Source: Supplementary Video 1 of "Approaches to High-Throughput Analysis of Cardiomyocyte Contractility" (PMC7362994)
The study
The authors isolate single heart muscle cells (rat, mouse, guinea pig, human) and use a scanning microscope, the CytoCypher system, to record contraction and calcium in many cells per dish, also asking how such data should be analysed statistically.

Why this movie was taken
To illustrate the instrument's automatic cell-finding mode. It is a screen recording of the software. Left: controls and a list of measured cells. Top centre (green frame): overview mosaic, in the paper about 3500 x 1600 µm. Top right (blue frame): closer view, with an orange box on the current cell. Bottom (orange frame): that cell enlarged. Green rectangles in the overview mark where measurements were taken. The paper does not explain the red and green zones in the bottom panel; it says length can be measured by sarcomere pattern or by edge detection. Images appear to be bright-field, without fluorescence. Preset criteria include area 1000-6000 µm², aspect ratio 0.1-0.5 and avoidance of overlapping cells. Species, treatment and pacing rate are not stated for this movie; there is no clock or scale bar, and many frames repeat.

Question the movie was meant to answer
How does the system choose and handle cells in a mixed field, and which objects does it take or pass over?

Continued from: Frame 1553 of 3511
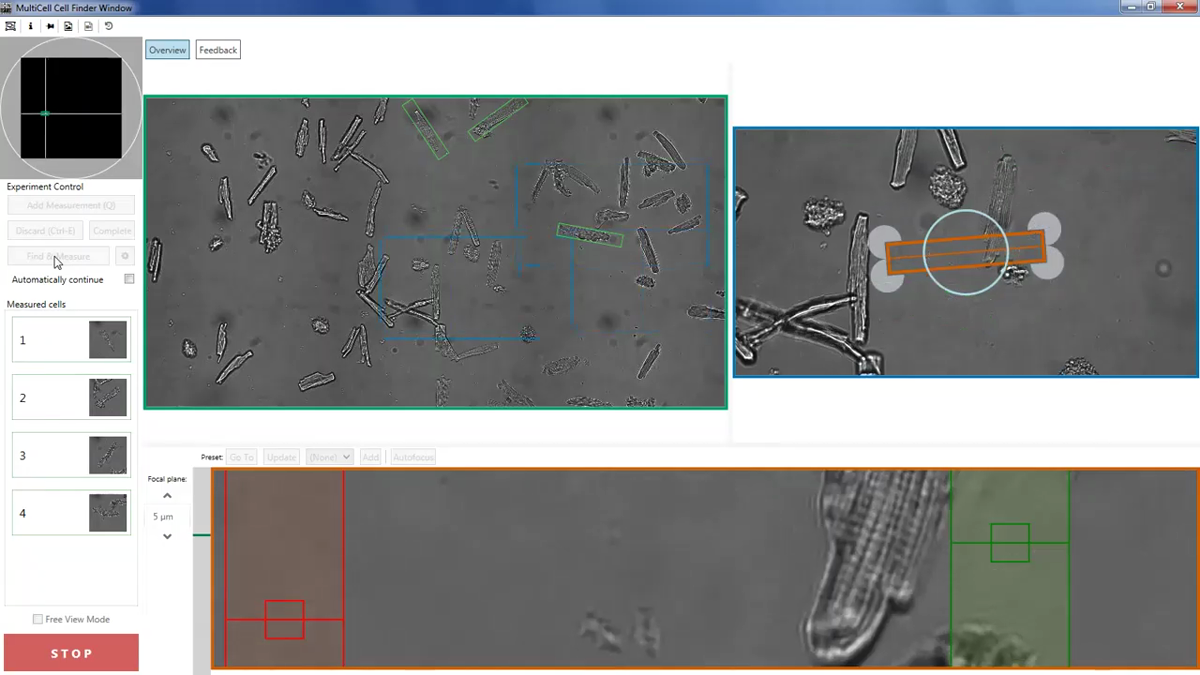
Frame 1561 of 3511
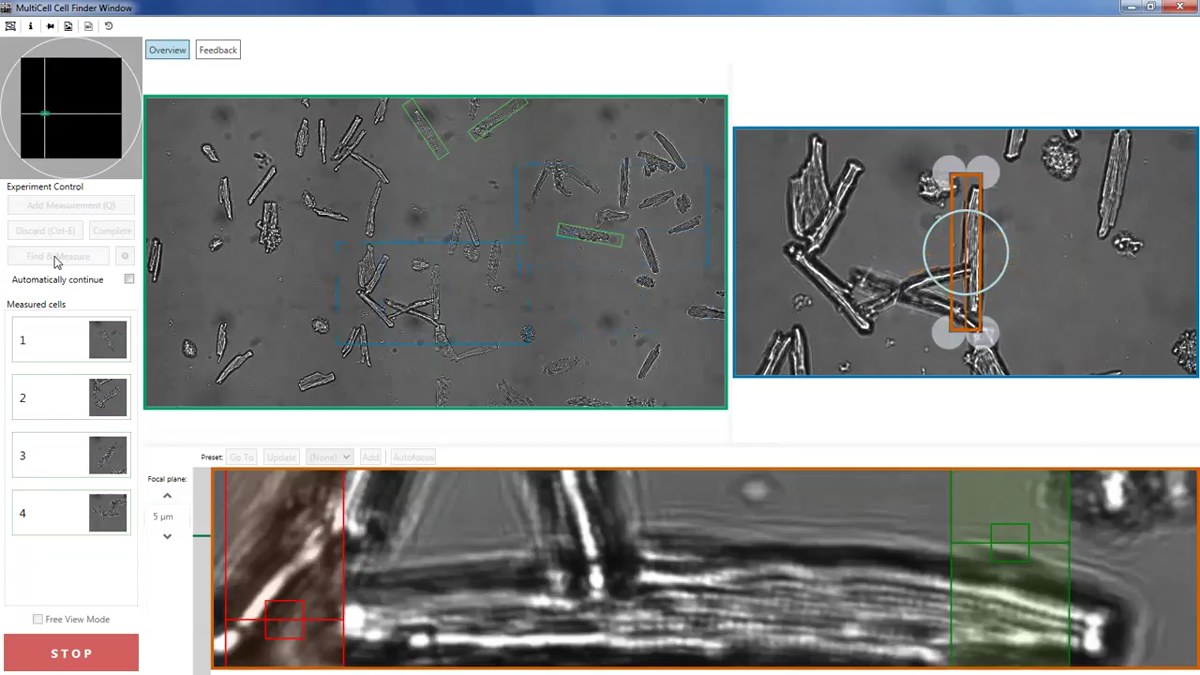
The search leaves the faint, striated rod and settles on one arm of a tangle of muscle cells, a rod that is hardly free of its neighbours. The box turns to this rod's long axis, which supports my reading of the last stop as transit. One end is blunt and free, but another rod's tip presses against its flank, and its far end meets more cells. The flank contact is probably a chance of settling or incomplete separation, since cardiomyocytes normally join mostly end to end through intercalated discs.

If these contacts adhere, a neighbour could load the rod or tug on it, so its shortening would not be its own. The preset against overlap has not kept it from being boxed, though it is not yet measured.

Lengthwise bundles, probably myofibrils, are visible, but thick bright and dark fringes show it is defocused, so missing striations say nothing about its sarcomeres. One zone covers neighbouring cells and the other stops short of the free end. The list stays at four, and I see no beat.

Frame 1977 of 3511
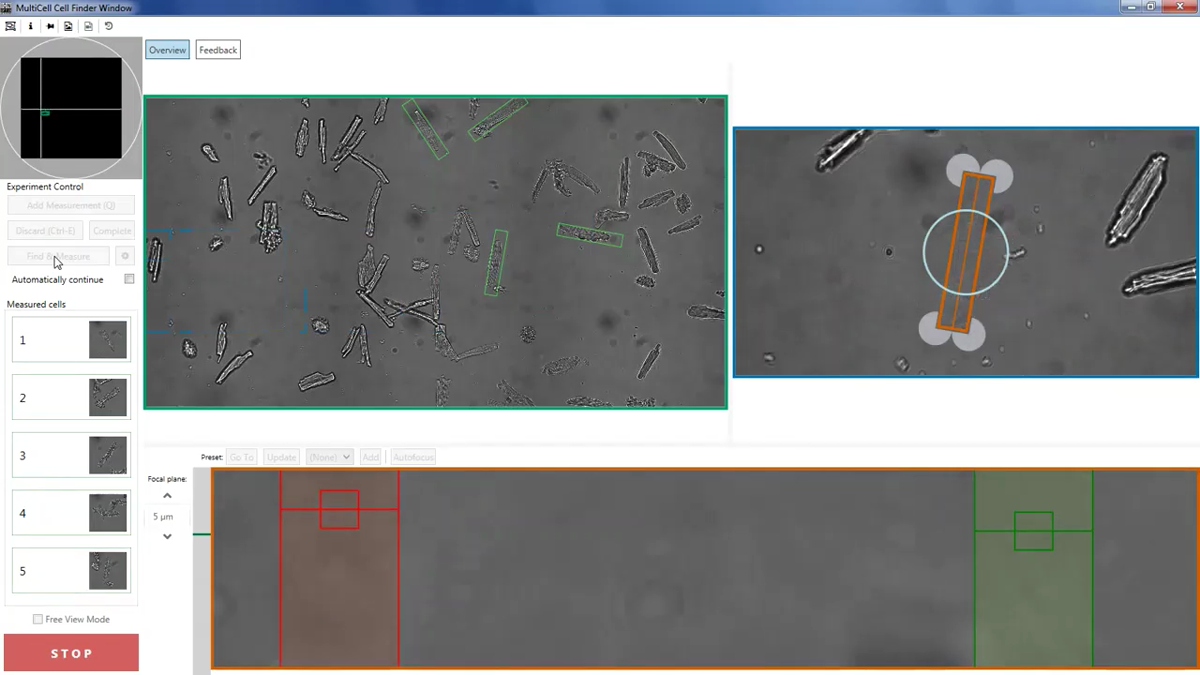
The search leaves the tangled muscle cell and measures a separate one that can shorten on its own. Better focus showed regular cross-striations in the tangled rod's free half, and after the search left it, it shortened by about 1.5% together with other rods around frames 1849 and 1879. It was therefore living and responsive, yet left unmeasured with a neighbour still against its flank. That fits the preset against overlap, although the reason is not shown.

The fifth cell measured is a broad rod packed with lengthwise myofibril bundles and cross-striations. It was one of the faint, grainy bodies in the overview, further weakening my first suggestion that such cells were dying. The tracking square sits on a narrow, rounded prong, probably a step of a former intercalated disc, rather than on the granular body nearby, perhaps debris or a collapsed cell. This cell beats around frames 1849 and 1879, shortening by about 0.7% in those frames. The prong end moves inward far more than the other end, which may be stuck to the dish or held by the debris there.

The search then crosses cell-free medium, probably in transit, with five cells listed.

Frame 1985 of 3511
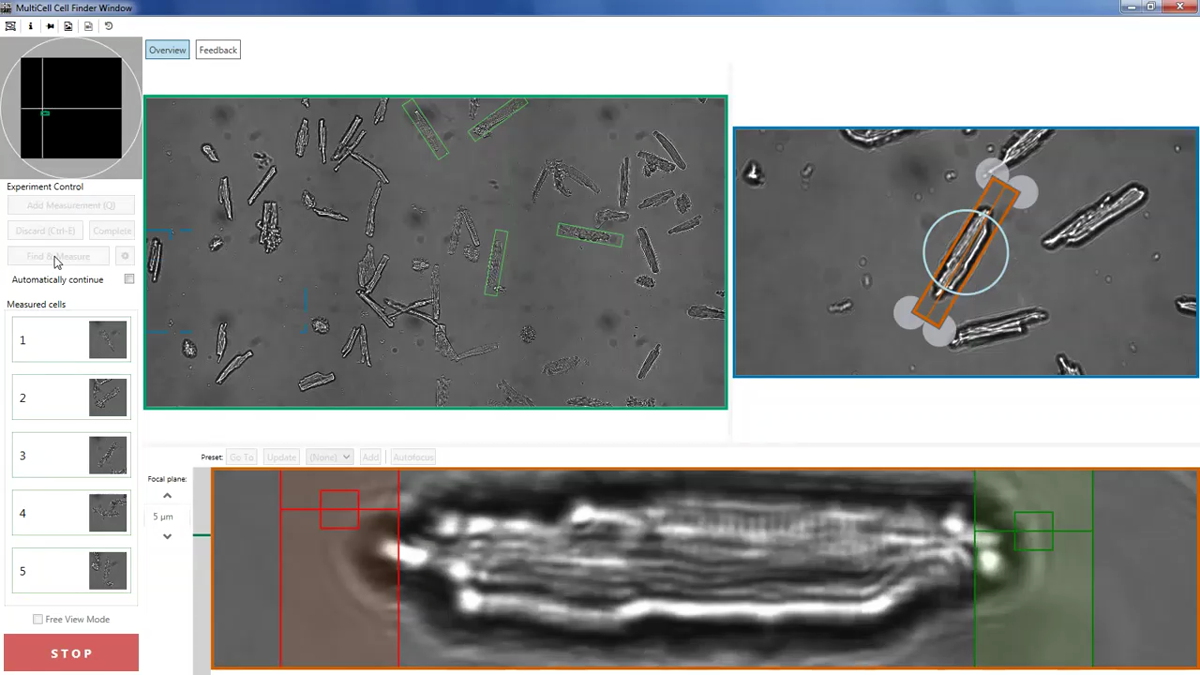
The search leaves bare medium and settles on a compact, isolated rod, supporting my reading of the last stop as transit. Two other rods lie near its ends without visibly touching it, so unlike the tangled candidate it should be able to shorten without a neighbour pulling on it.

Its myofibril bundles run lengthwise and converge toward tapered ends, where small knobs probably mark former intercalated-disc attachments. Fine cross-striations become clearer along an upper bundle while both tips stay put, so focus is revealing aligned Z-discs there rather than the cell contracting. Elsewhere the thick bright and dark fringes still hide the banding, so sarcomere order across the rest of the cell remains open.

The box has turned to the cell's long axis, but the zones have not moved since they lay over bare medium, so their overlap with the tips is probably chance. The list stays at five, and I see no beat.

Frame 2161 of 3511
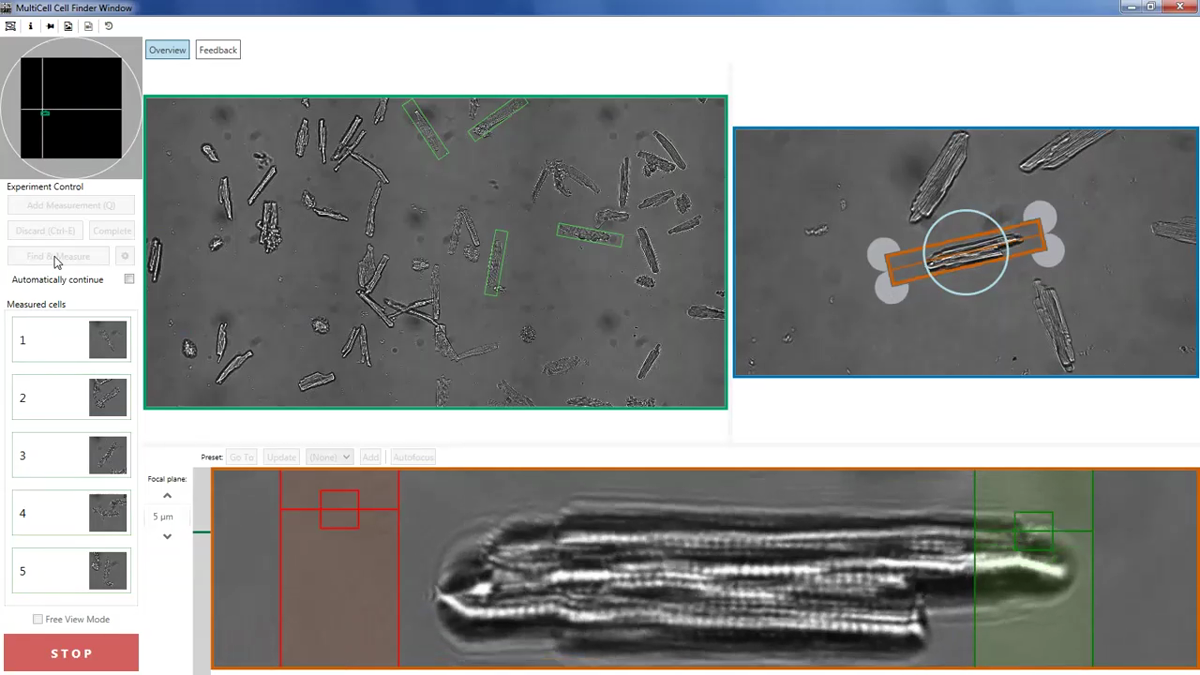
The compact rod proves well ordered and able to contract, but is left unmeasured. Brief sharp focus brought out cross-striations over most of its width, so the sarcomere order I left open was hidden by defocus. Around frame 2059 both ends pull inward, shortening it by about 1.7%, and by frame 2065 it is back at its former length and focus. Separation, aligned Z-discs and a visible contraction were thus not enough; a weak edge signal from its thick fringes is one possibility, but no reason is shown.

The search moves to one of its neighbours, identifiable because the surrounding rods keep their arrangement. This cell also lies free. Evenly spaced striations run along its bundles, so its Z-discs are in register within them. Several bundles stop together at a steep shoulder while others continue into a longer arm, probably a stepped former intercalated disc. If all its sarcomeres shorten by the same fraction, the longer bundles would shorten more in absolute terms, so the tracked tip matters.

The box follows the cell's axis, but one zone still covers bare medium. I see no clear beat in this cell yet.

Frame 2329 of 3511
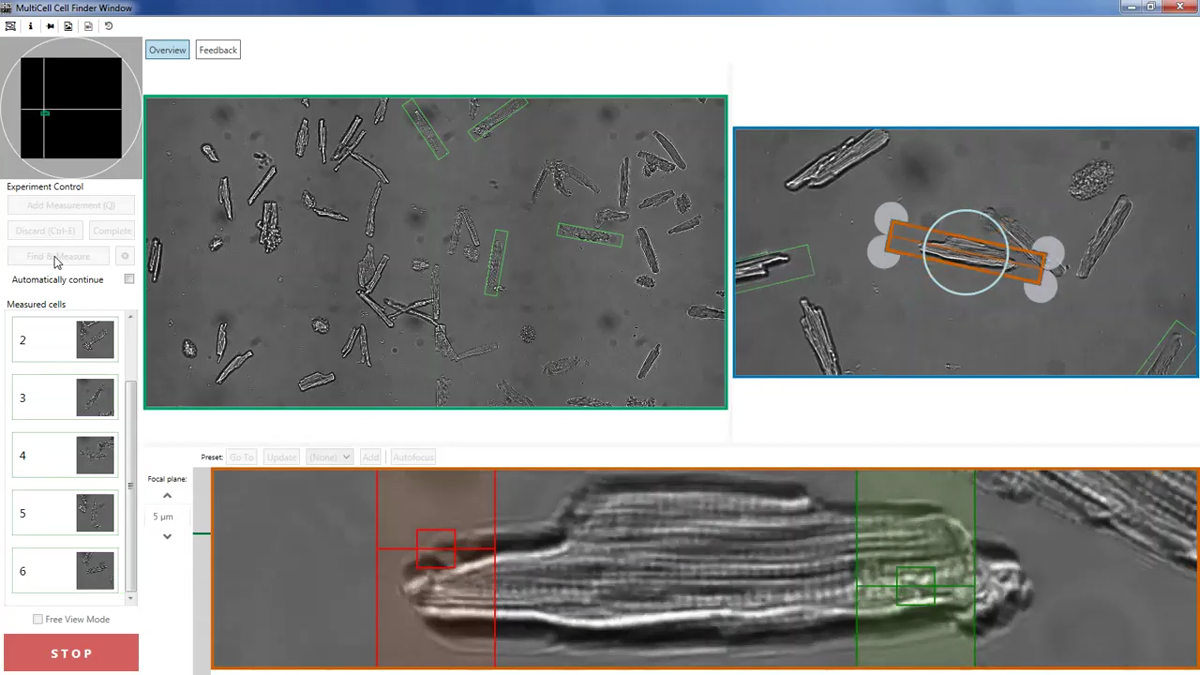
The stepped rod becomes the sixth measured cell, with its shorter myofibril bundles serving as one end of the tracked length. The zones moved onto the cell as its entry opened, and the tracking square settled where those bundles stop, leaving the longer arm outside. If all sarcomeres shorten by the same fraction, this would miss some absolute shortening but give the right fraction, provided the tracked length is the divisor. Unlike the earlier measured cells, this one does not move in any frame sampled from its entry. Rods around it are just as still in those frames, so the beats may all fall between them, and its stillness does not show that it failed to respond.

The finder then moves to a broader neighbour, with six cells listed. Cross-striations run through its body, so its Z-discs remain aligned, but they give way at one end to a curved, bright border and a crumpled knob. That knob is probably locally overcontracted muscle or a torn remnant of a neighbour at the intercalated disc. Another striated cell lies close to this end without clear contact. The zones keep their previous positions, so they do not yet show which edge would be tracked.

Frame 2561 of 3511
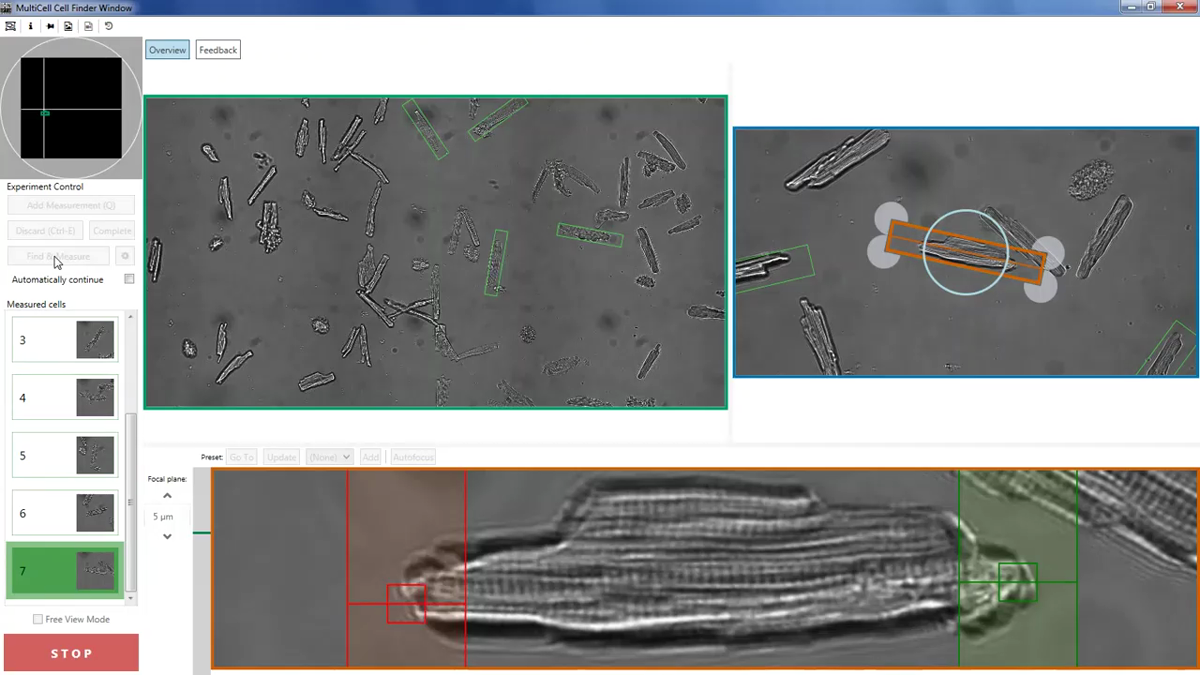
The broad cell becomes the seventh one measured, with its crumpled knob counted as part of its length, and near the end of its entry it contracts out of step with its neighbours. Around frame 2551 the tapered end and the middle pull inward; by 2557 that end has largely relaxed while the knob end is drawn in, and by 2563 the cell is back at rest. The rods around it stay still. A contraction that starts toward one end, travels along the cell and is not shared is probably spontaneous, driven by a calcium wave rather than by pacing. In other work, isolated rat ventricular myocytes with modest calcium overload show such spontaneous waves (PMC5852542).

As the entry opened, the zones moved outward and the tracking squares settled on the tapered tip and the knob's outer border, the reverse of the sixth cell, whose longer arm was left out. The knob shows no banding but is pulled in with the cell, so it is firmly attached and probably mostly carried. Because it makes up about a tenth of the tracked length, fractional shortening would read low.

Cross-striations run through most bundles up to the curved border, so sarcomere order ends abruptly there. A gap still separates the body from the adjacent striated cell.

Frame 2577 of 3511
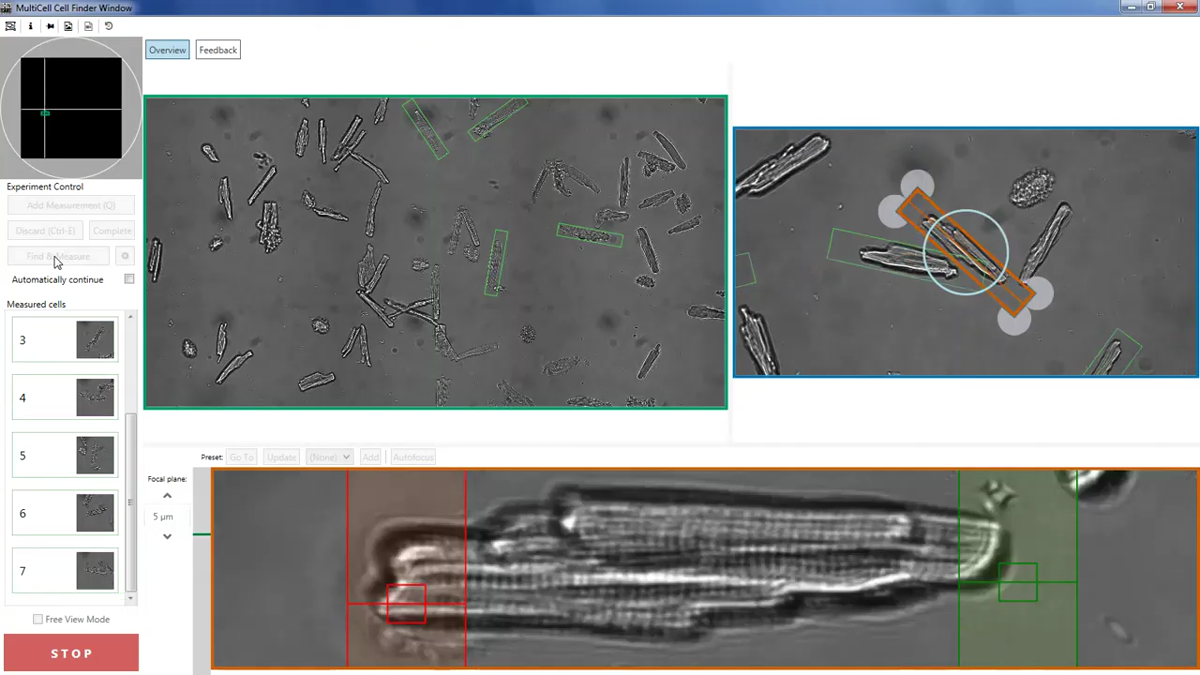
The finder treats the two neighbours as separate cells. The seventh entry closes with its cell back at resting length after its lone contraction, and the box turns onto the striated rod beside its knob. Part of that rod lies inside the seventh cell's measurement rectangle, yet it is still taken up as its own candidate. A narrow strip of medium seems to separate its flank from the knob, supporting my earlier reading of no clear contact, so it can probably shorten without pulling on its neighbour.

Cross-striations run across most of its bundles, so its Z-discs are well aligned. One end splits into blunt steps, probably former intercalated discs. The other is smoothly rounded, and its curved lines could be bent terminal sarcomeres or fringes from the thick edge. An upper bundle appears to stop just short of it.

The zones keep the seventh cell's positions, with one tracking square just off the rounded end, so length tracking has not yet been set. I see no beat in these few frames.

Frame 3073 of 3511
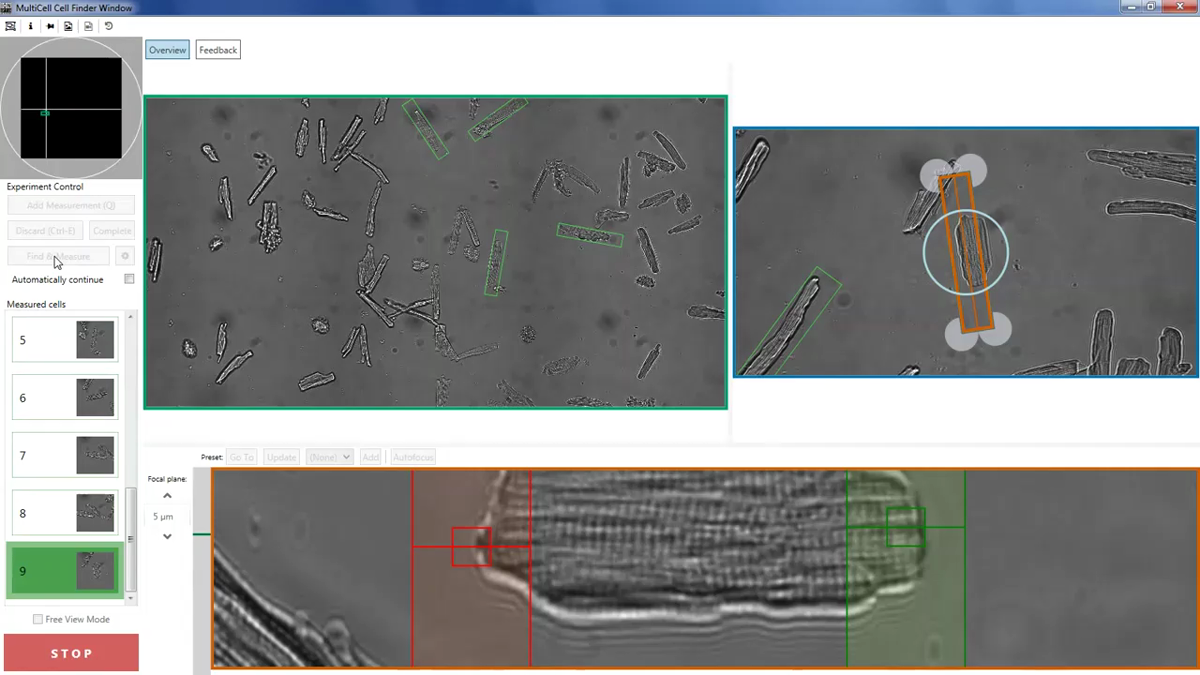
The finder has now measured two more free-standing cells with well-ordered sarcomeres, one beating firmly and one barely. The striated rod beside the seventh cell's knob became the eighth entry. Once the view shifted, clear medium lay between its flank and the knob, so contact is unlikely to have loaded it. The zones settled on its stepped tip and rounded end. Around frames 2689, 2719, 2749, 2779 and 2809 both ends move inward and return, shortening it by about 1.3%, one beat about every 30 frames. The seventh cell shows no matching movement, which fits its lone contraction having been spontaneous. Several bundles run past the shorter upper one into the rounded end, making it probably muscle rather than a fringe.

The ninth cell, still being recorded, is short and broad, with a width roughly 0.4 of its length, near the upper preset limit. Striations cross nearly all its bundles and reach close to its blunt end, so its stubby form does not imply hypercontraction, which would usually disrupt this banding. Around frames 2959, 2989 and 3019 it shifts by only a few tenths of a percent of its length while a nearby rod clearly shortens, so orderly sarcomeres here go with a weak visible contraction.

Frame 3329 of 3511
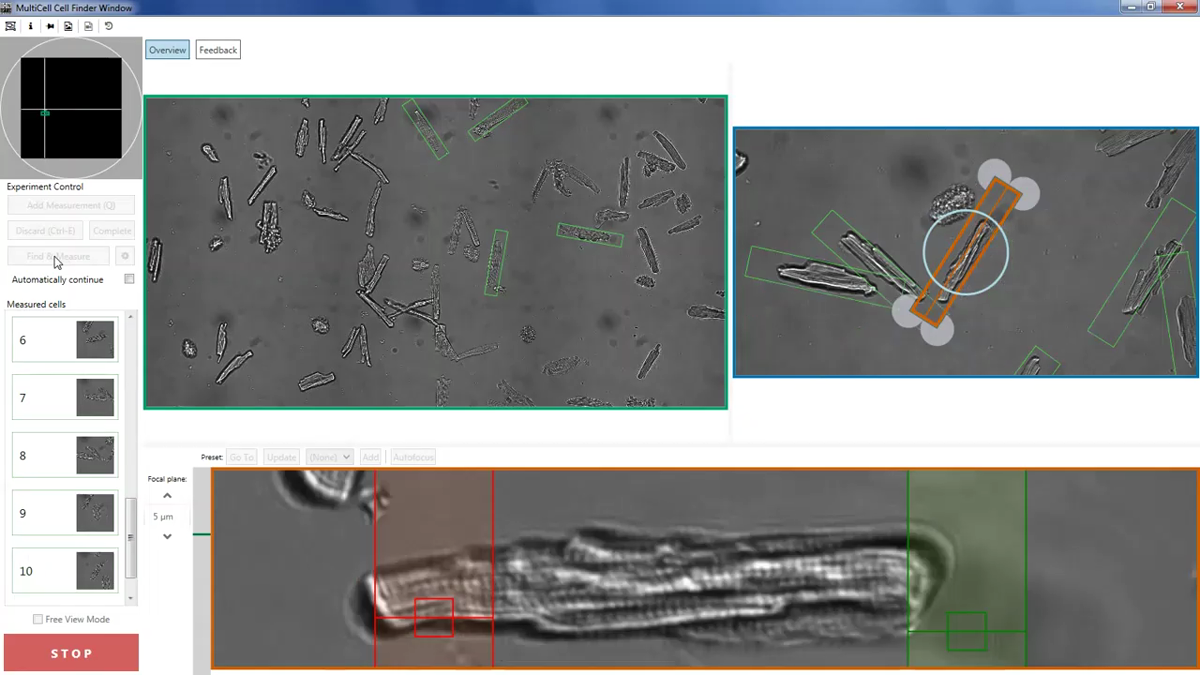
The tenth cell measured is a broad cardiomyocyte whose main contractile body stayed ordered and works despite ragged flanks. Cross-striations run through its parallel bundles and into a round-tipped side arm that stops partway along the body, so the arm is muscle, probably a short branch or a former stepped attachment. Near the other end, a curled, unstriated knob could be a membrane bleb or a locally collapsed branch. As the entry opened, the zones moved to the ends of the main body, leaving arm and knob out, so the length recorded should mainly reflect living sarcomeres. Around frames 3199, 3229, 3259, 3289 and 3319 the cell shortens, by about 2% at the largest sampled beat, and relaxes fully between. Most of the movement is at its tapered end, the arm slides with the body and the knob hardly moves, so the opposite end may be held to the dish.

The finder then takes up a slender rod close to already measured cells. A neighbour's tip lies near one end, with medium apparently between them. Fine striations show at that end and along most of its middle bundles. A compact, granular cell nearby, probably hypercontracted, is left outside the box. The zones still hold the tenth cell's positions, with ten cells listed.

